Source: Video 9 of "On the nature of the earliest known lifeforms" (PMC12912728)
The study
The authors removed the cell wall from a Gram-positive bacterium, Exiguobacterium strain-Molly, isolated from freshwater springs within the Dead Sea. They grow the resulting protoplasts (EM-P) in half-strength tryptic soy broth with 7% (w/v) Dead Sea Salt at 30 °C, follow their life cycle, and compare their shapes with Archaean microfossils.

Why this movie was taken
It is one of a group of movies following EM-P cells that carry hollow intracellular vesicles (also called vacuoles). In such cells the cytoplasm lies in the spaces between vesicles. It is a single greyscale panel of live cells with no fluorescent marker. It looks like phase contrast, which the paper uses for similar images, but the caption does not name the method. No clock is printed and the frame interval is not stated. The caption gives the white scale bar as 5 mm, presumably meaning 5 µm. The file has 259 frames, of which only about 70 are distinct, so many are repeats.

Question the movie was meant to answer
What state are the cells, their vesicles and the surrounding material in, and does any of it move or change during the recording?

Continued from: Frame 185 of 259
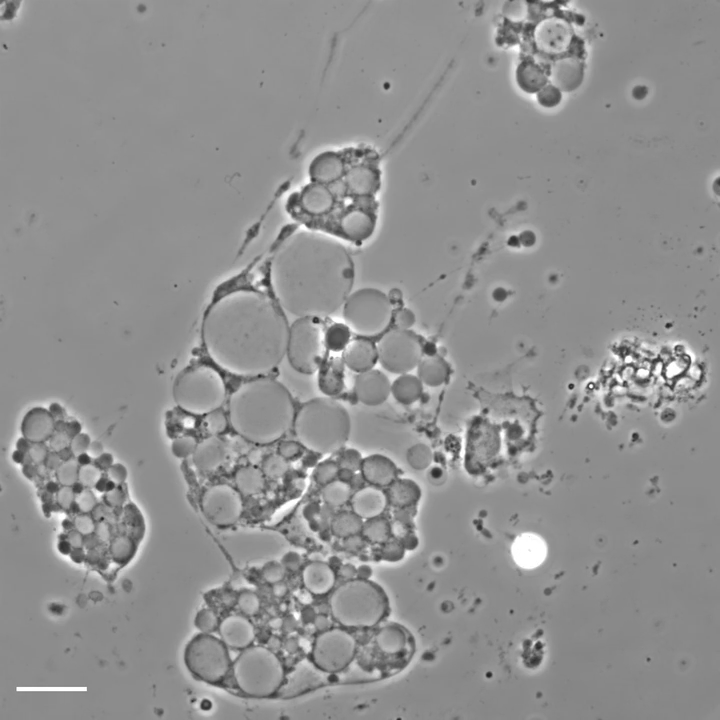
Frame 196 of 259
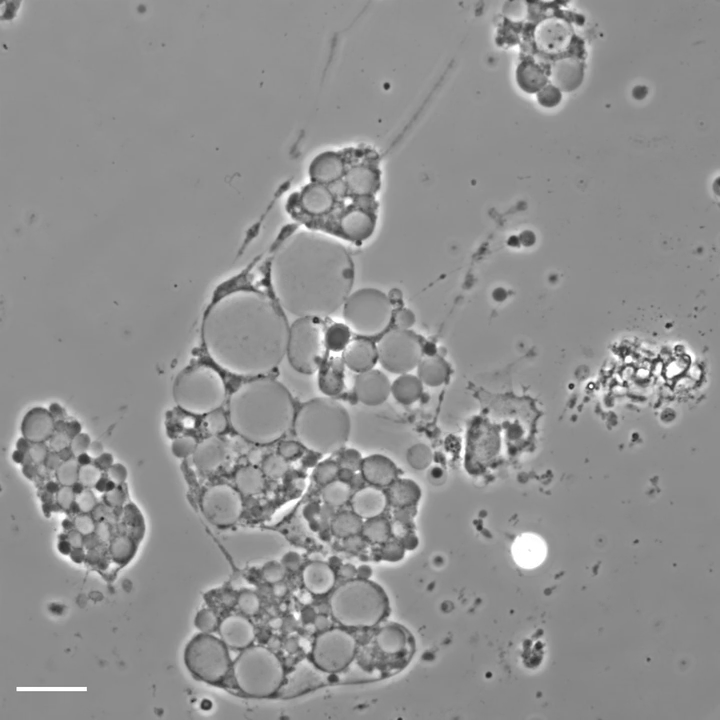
The protoplasts show no lasting structural change. In the uppermost cell's large vesicle, one granule moves about 0.2 µm toward the lower rim, while the others shift by 0.1 µm or less inside an unmoved membrane. This adds only weak support for thermal wandering in a fluid lumen. The cells, strands and fixed debris hold their positions, so there is no sign of motility.

The elongated body below the dense sphere in the central cluster contrasts with its round, clear neighbours. Its dense, granular contents suggest a leftover pocket of cytoplasm, perhaps from a cell whose outer membrane has gone, though a separate small protoplast would look similar. A free, wall-less compartment under tension would be expected to round up, so this one is probably slack or held by adhesion at its ends. It neither rounds, divides nor joins the sphere above it, so its shape is not evidence of division, and viability remains undecided.

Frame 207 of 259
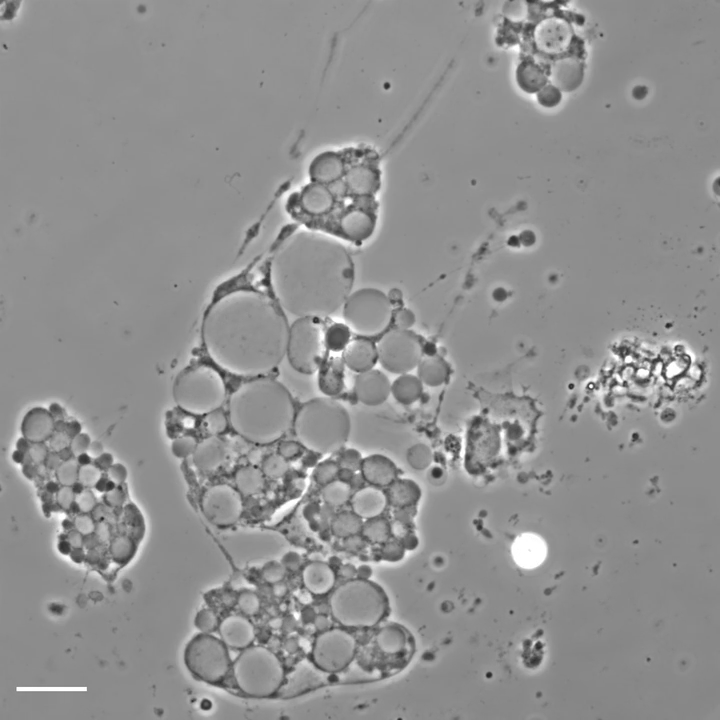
The protoplasts show no lasting structural change. In the uppermost cell's large vesicle, the granules were already dispersed and remain so: two of them each move about 0.2 µm, while the others stay put within an unmoved membrane. This again fits thermal wandering in a fluid lumen.

The vesicle-filled cell lying apart from the main cluster has the same basic architecture as the packed cells within it, so close contact with neighbours is probably not needed to maintain this state. The loose particle beside its margin drifts by about 0.2 µm, but no part of the cell moves with it. The cell holds small, phase-dense bodies among paler vesicles. These may be compact pockets of cytoplasm or vesicles with concentrated contents, and phase contrast cannot separate the two. They keep their positions and density without visibly merging with the paler compartments, which suggests continued separation but does not show metabolism. Viability remains undecided.

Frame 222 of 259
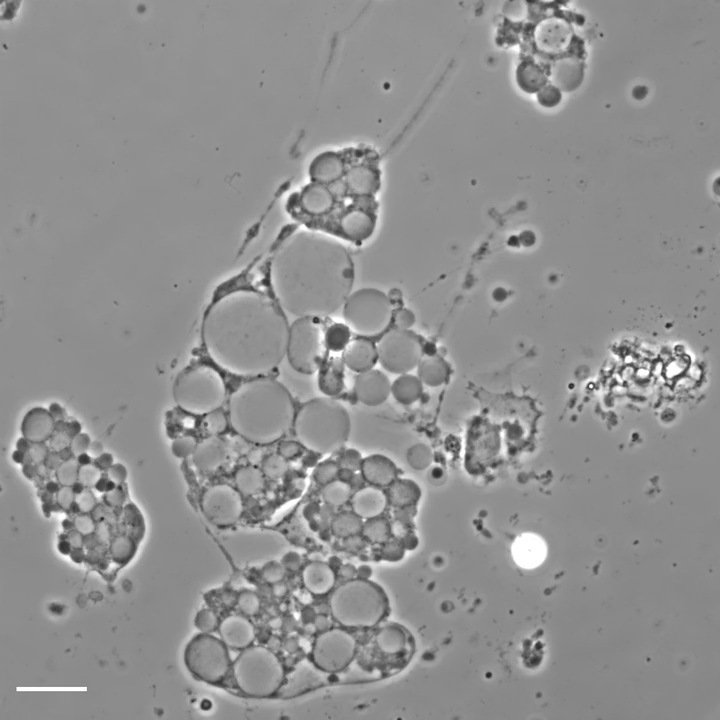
The protoplasts show no lasting structural change. In the uppermost cell's large vesicle, one of the four main granules moves about 0.4 µm and another about 0.2 µm, in different directions, while the stationary one holds its place inside an unmoved membrane. Unlike directions argue against a flow carrying them together and fit independent thermal wandering.

A pale sphere lying by itself between the packed cell and the lysed remnant shows what a compartment does without close neighbours. It has no visible cytoplasm around it, yet stays round and slightly denser than the medium. It is probably a vesicle left over from a broken cell, although a small, dilute protoplast would look similar. Its roundness suggests that surface tension or a slight internal pressure sets its shape, without support from crowding. It neither fades nor collapses here, consistent with a sealed membrane but not evidence of metabolism, so viability remains undecided.

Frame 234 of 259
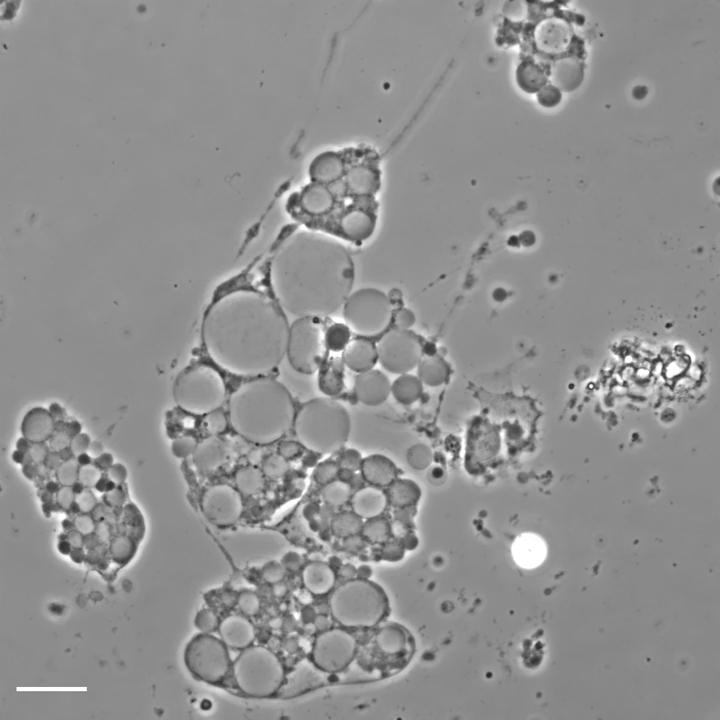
The protoplasts show no lasting structural change. In the uppermost cell's large vesicle, three granules shift by about 0.1 to 0.3 µm, each in its own direction, while the stationary one stays put inside an unmoved membrane. This adds to the case for independent thermal wandering in a fluid lumen.

At the lower end of the bright cleft, a thin, granular web joins the vesicle-rich cell to the packed cell. It is probably shared or drawn-out membrane with a little cytoplasm, although flattened lysis residue would look similar. Its free edge curves inward between attachment points, as expected of a sheet under tension and pinned at its corners. It neither retracts nor tears here, so any tension is balanced, probably by adhesion to the cells or glass. Whether the two cells share cytoplasm through it cannot be seen, and viability remains undecided.

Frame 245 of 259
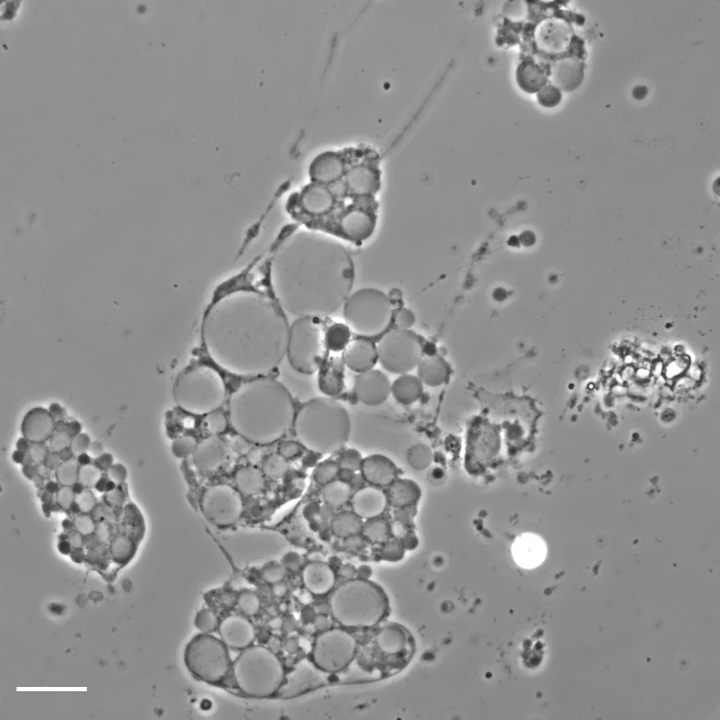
The protoplasts show no lasting structural change, but one granule in the uppermost cell's large vesicle makes one of its larger moves. It rises about 0.4 µm toward the stationary granule, and another shifts about 0.2 µm, so that three now lie in a rough line inside an unmoved membrane. Such a line could suggest a chain, but these granules arrived separately, so chance is likelier.

Vesicles embedded in cytoplasm, such as the round one at the middle of the packed cell, look brighter than the medium, whereas most loose spheres beside the central cluster look slightly darker. My first note, that lumens match the medium, therefore holds best for the largest vesicles. In wall-less Listeria, lumens that look like the medium are thought to hold extracellular fluid [PMC5123018]. The embedded lumens may be more dilute, but a phase halo from the surrounding dense cytoplasm would brighten them too, so contents cannot be ranked by brightness alone. Each vesicle keeps its own density here, with no visible mixing or leakage, which fits sealed membranes but leaves viability undecided.

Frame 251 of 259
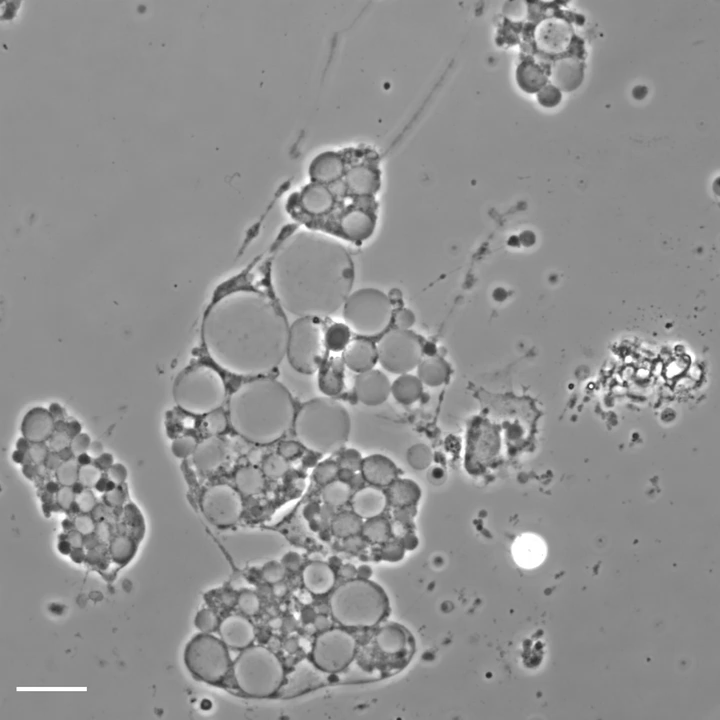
The protoplasts show no lasting structural change. In the uppermost cell's large vesicle, the granules hardly move over this short stretch; they look crisper only because the image itself sharpens.

Fluid lumens are probably not unique to that vesicle. Since the recording began, a dark speck in a round vesicle about 2 µm wide, in the cell beside the bright cleft, has wandered over about 0.5 µm, and a faint speck in one of the largest central vesicles has done so over a similar distance, while both membranes held. From physics, a granule about 0.3 µm wide in water would wander through a vesicle 3 µm wide in roughly a second. In another recording of these protoplasts, free particles in the medium take clearly larger steps from image to image than these granules do. If the two recordings share a similar pace, the lumen is more viscous than the medium, or the granules brush against its membrane. With no frame interval, that remains a guess. The vesicle boundaries, cleft and connecting strand all hold, with no fusion or rupture, and viability remains undecided.

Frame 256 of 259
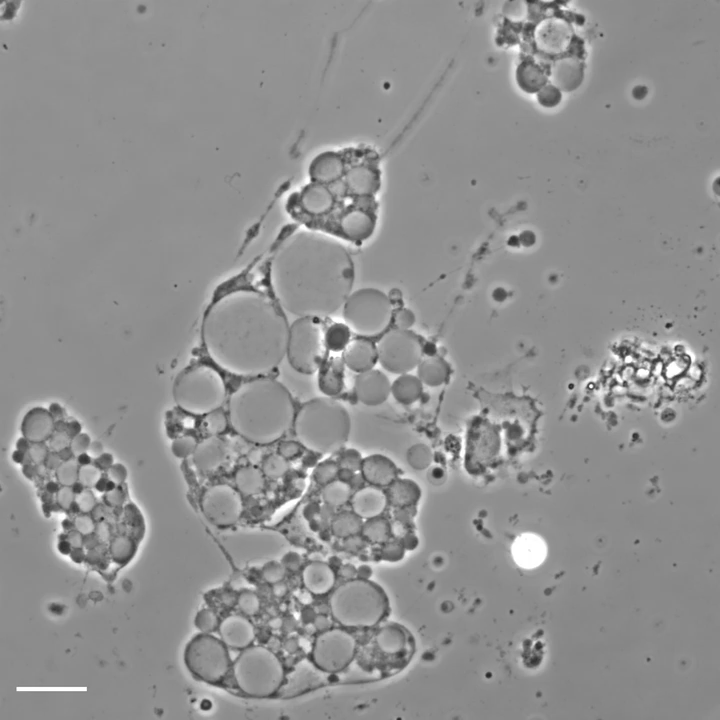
The protoplasts show no lasting structural change as the recording nears its end. In the uppermost cell's large vesicle, the mobile granules shift by about 0.2 µm while the stationary one stays put inside an unmoved membrane, so this interval adds little to the case for thermal wandering. Elsewhere the cytoplasmic seams, bright cleft and connecting strand hold, and the dense body stays at the rim of its large vesicle.

My first note suggested that the central cluster's large vesicles might be a later stage than the packed small ones. Earlier work on such protoplasts reports small vesicles growing while cytoplasm is depleted [PMC10963365], which agrees, but no cell has moved between these states here, and the two could still be separate outcomes. If small vesicles do merge or swell into large ones, it happens too slowly or too rarely to be caught. The recording thus supports durable, separate compartments, several of them probably fluid-filled, but leaves open whether the cells around them are alive.

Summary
Without a wall, these Exiguobacterium protoplasts are shaped by membrane, adhesion and osmotic balance. Hollow vesicles fill most of each cell and squeeze granular cytoplasm into seams and wedges between them. Earlier work on such protoplasts found that the vesicles form by inward folding of the cell membrane and later hold small, mobile daughter cells [PMC10963365]; the movie begins after the vesicles formed.

From frame 1 to frame 256, seven measured vesicles change diameter by about 1% or less, and contacts and phase densities hold, with no visible fusion, rupture or division. Strands, the web beside the bright cleft and the outlines of lysed remnants also persist. The membranes therefore appear sealed and near osmotic balance over this interval, whose real duration is unknown.

Movement is confined to small things. In the uppermost cell's large vesicle, several granules wander independently by up to about 0.4 µm between the frames described. Two converge by frame 110, overlap, and are about 0.8 µm apart by frame 140, while one granule stays at the same spot throughout, probably attached to the membrane. Specks also wander in at least two other vesicles, and fine grains jostle inside one lysed remnant. A particle leaves the margin of the isolated cell between frames 80 and 95 and then drifts beside it. Thermal motion is sufficient to explain all of this.

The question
The movie answers the question partly. The state is clear: frames 1, 69, 140, 207 and 256 show the same heavily vesiculated cells, with cytoplasm confined between vesicles, amid strands, loose spheres and collapsed remnants that suggest earlier lysis. The cells, vesicle boundaries and nearly all surrounding material show no lasting change; most outside granules are stuck or only rock in place. Granules inside some vesicles do move, and small gaps between crowded vesicles flicker, probably from local jostling, without any streaming. The movie cannot show whether the cells are alive, what the granules are, or whether small vesicles become large ones. Unknown timing means slow activity could be missed.

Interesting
1. The granules in the uppermost cell's vesicle wander while its membrane and one granule stay fixed. They could be daughter cells, as reported for such protoplasts, or trapped cytoplasmic fragments. I am confident that they move, but not what they are. Timed, fast imaging would test for diffusion; membrane and DNA dyes would help identify them.

2. Loose spheres beside the central cluster and one isolated sphere stay intact without a visible outer envelope, and a body inside a lysed remnant keeps moving contents. Compartments may thus outlast their parent cell, which matters for what could be preserved as a microfossil. My confidence is moderate, because small, dilute protoplasts look similar. Membrane and cytoplasmic markers, followed through lysis, would distinguish them.

3. One large vesicle stays D-shaped beside a gap, while most neighbours are round. It may be slack or held by adhesion, so tension could differ between compartments. My confidence in the shape is high, but in its cause low. Mild osmotic shifts could test slackness, with 3D membrane imaging to reveal hidden contacts.

